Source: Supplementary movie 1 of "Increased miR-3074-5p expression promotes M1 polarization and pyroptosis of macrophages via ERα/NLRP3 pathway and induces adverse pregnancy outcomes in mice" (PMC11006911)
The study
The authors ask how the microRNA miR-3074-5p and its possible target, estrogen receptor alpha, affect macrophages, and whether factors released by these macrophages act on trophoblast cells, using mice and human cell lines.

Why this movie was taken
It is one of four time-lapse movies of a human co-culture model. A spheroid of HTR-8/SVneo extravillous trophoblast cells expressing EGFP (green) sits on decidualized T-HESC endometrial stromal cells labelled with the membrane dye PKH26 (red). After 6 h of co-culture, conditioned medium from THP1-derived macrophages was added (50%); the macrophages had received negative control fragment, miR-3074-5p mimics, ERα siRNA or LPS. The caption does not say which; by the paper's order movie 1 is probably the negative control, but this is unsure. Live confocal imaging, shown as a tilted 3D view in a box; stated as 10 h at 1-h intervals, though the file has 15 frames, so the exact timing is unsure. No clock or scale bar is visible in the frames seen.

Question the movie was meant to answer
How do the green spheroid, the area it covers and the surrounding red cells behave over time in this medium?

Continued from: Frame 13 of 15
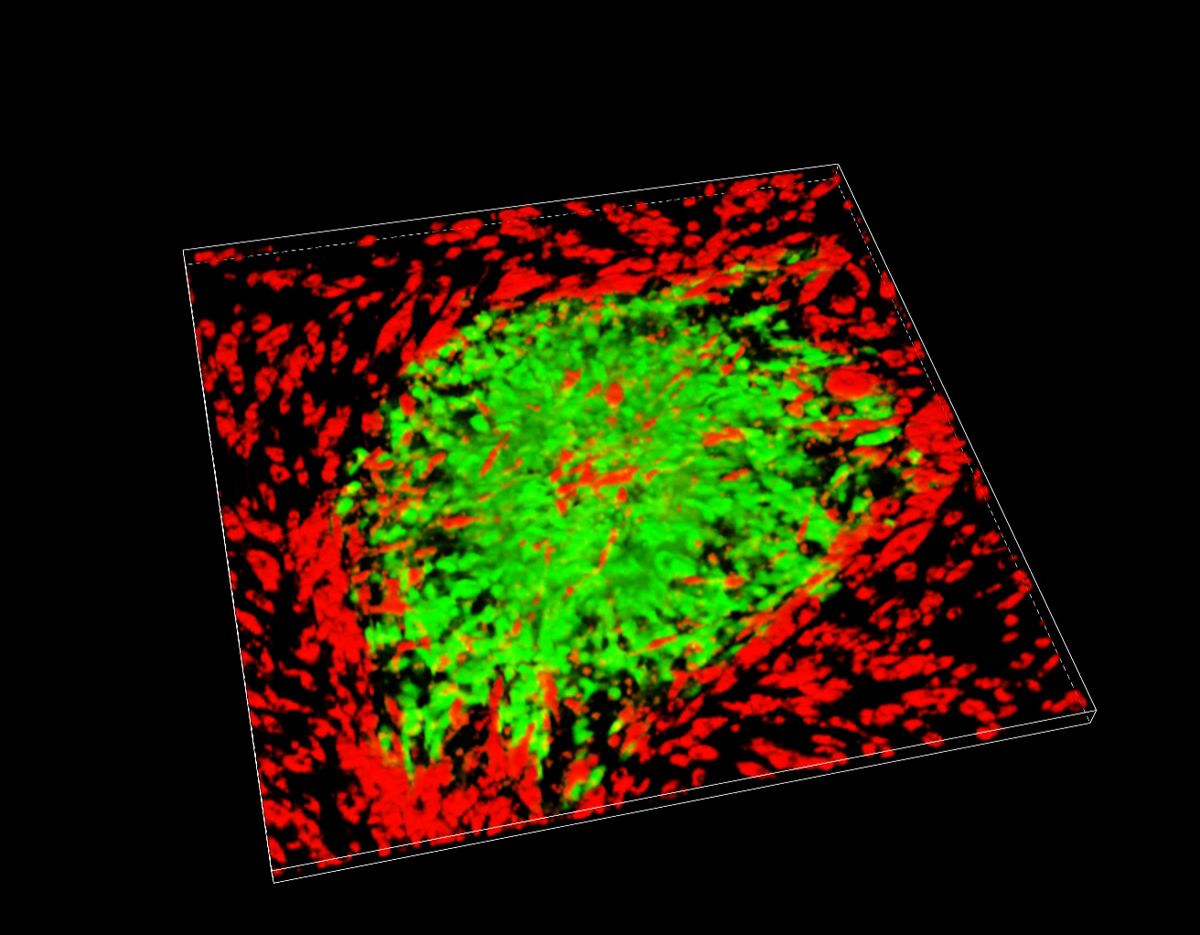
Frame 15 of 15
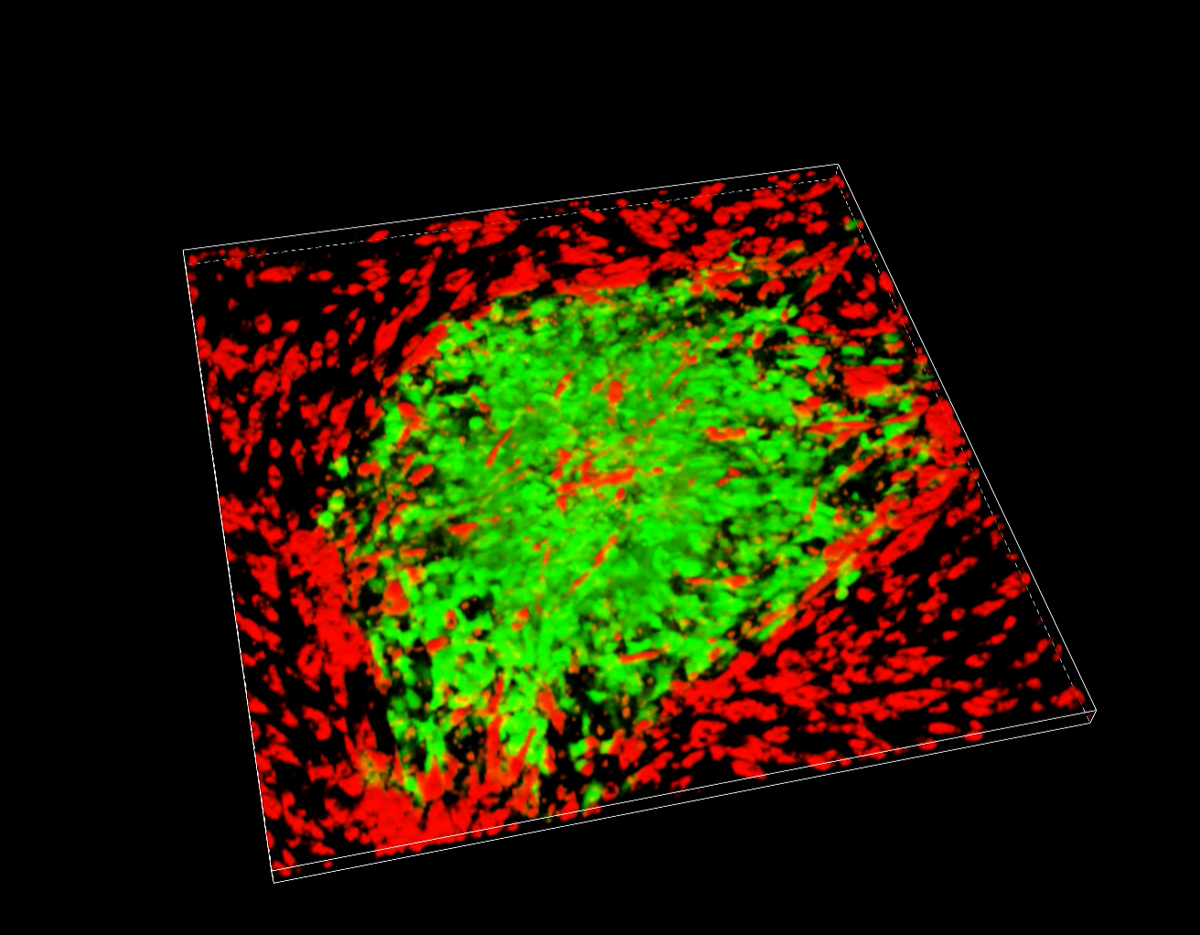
Trophoblasts are now getting past the stromal boundary at several places, mostly as single cells or small groups. At the side band, the cell that had reached the outer face is followed by a small cluster that bulges out and now stands clear on open ground. This stepwise passage is the strongest evidence that trophoblasts cross the band, although passage over or under it remains possible. Two rounded cells stand clear of the rim opposite the flank, and others appear beyond the far rim and past the large oval stromal cell. That cell becomes smaller and more irregular without an obvious daughter pair, so I now doubt it was dividing.

Elsewhere the rim spreads unevenly: the side edge as a whole nearly stalls while the near and flank edges keep advancing. The near stromal mass moves outward to the field edge, and the wall beside it opens a gap that trophoblasts have not filled. Displacement therefore does not simply mean invasion. The leading near cluster scatters, and one cell probably leaves the field, so covered area now underestimates spread. The core and its stromal strands persist: the trophoblasts spread by combining local displacement with intermingling. Any macrophage effect still needs matched, replicated comparison with the other treatments.

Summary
Extravillous trophoblasts spread by gaining traction at the rim while their core stays cohesive, and the decidualized stroma yields, aligns or mixes with them. Frame numbers are the safest times: 15 frames would span 14 h at 1-h intervals, or about 0.7 h per frame over 10 h. At frame 1 the spheroid is already attached and compact, with a loosening edge. From the first interval, stromal cells beside the near border and flank move outward; by frame 5 the sheet covers about 1.4 times its starting area and the near stroma has crowded into a dense mass. By frame 9 trophoblasts leave along separate routes, as a strand between end-on stromal cells and a thin line along parallel ones. At frame 11 a band of stromal cells closes along a side rim that had slowed before the band formed. Between frames 12 and 15 trophoblasts pass from within that band to its outer side, and small groups appear beyond other borders. Stromal strands persist within the core throughout. Settling and flattening of the spheroid may contribute to early spread, but later separation of cells points to migration.

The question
The movie answers the question partly. The spheroid opens into a wide sheet with a dispersing margin; corrected for the tilt, its covered area grows about 2.2-fold between frames 1 and 15, with gaps inside the rim and at least one cell probably leaving the field. Stromal cells next to the rim move outward throughout, most where the trophoblasts advance most, while stroma farther away moves little or, on the side, drifts toward the near border. Others remain among the trophoblasts. Frames 12 to 15 give the best evidence of trophoblasts crossing the stromal boundary, but the tilted projection cannot separate invasion from passage over or under it. The movie cannot show whether the medium caused this. In the three companion movies the sheets also spread, about 1.9- to 2.2-fold, and push rim stroma outward, so these behaviours belong to the co-culture in general; with one spheroid each and uncertain treatments, the small differences prove nothing.

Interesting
Stromal orientation may steer trophoblasts. Rim sectors whose stroma already lies end-on at frame 1 later advance farther, and those facing parallel stroma advance least (rank correlation about 0.7 over 12 sectors). I am moderately confident of the association; the order in time favours steering, but neighbouring sectors are not independent and this is one spheroid. Seeding spheroids on stroma prealigned by micropatterning would test this.

Stromal strands survive within the core for the whole movie, so trophoblasts may cover or intermingle with stroma without clearing it. PKH26 signal over the core falls by roughly a quarter by frame 7 and then holds steady. I am confident that signal persists, less so that every strand is a living cell at the same depth. Optical sections, a viability dye and a nuclear reporter in the stromal cells would tell.

Small PKH26-positive bodies lie among the trophoblasts in every frame; they grow in number about as fast as the sheet grows in area, and from about frame 10 some sit in dark gaps. They could be dying stromal cells, membrane left by migrating cells, or material engulfed by trophoblasts. My confidence in any one explanation is low, because lipophilic membrane dyes can transfer between cells, as shown for DiI (PMC10353338). A genetically encoded stromal label, a caspase reporter and high-resolution sections would separate these.

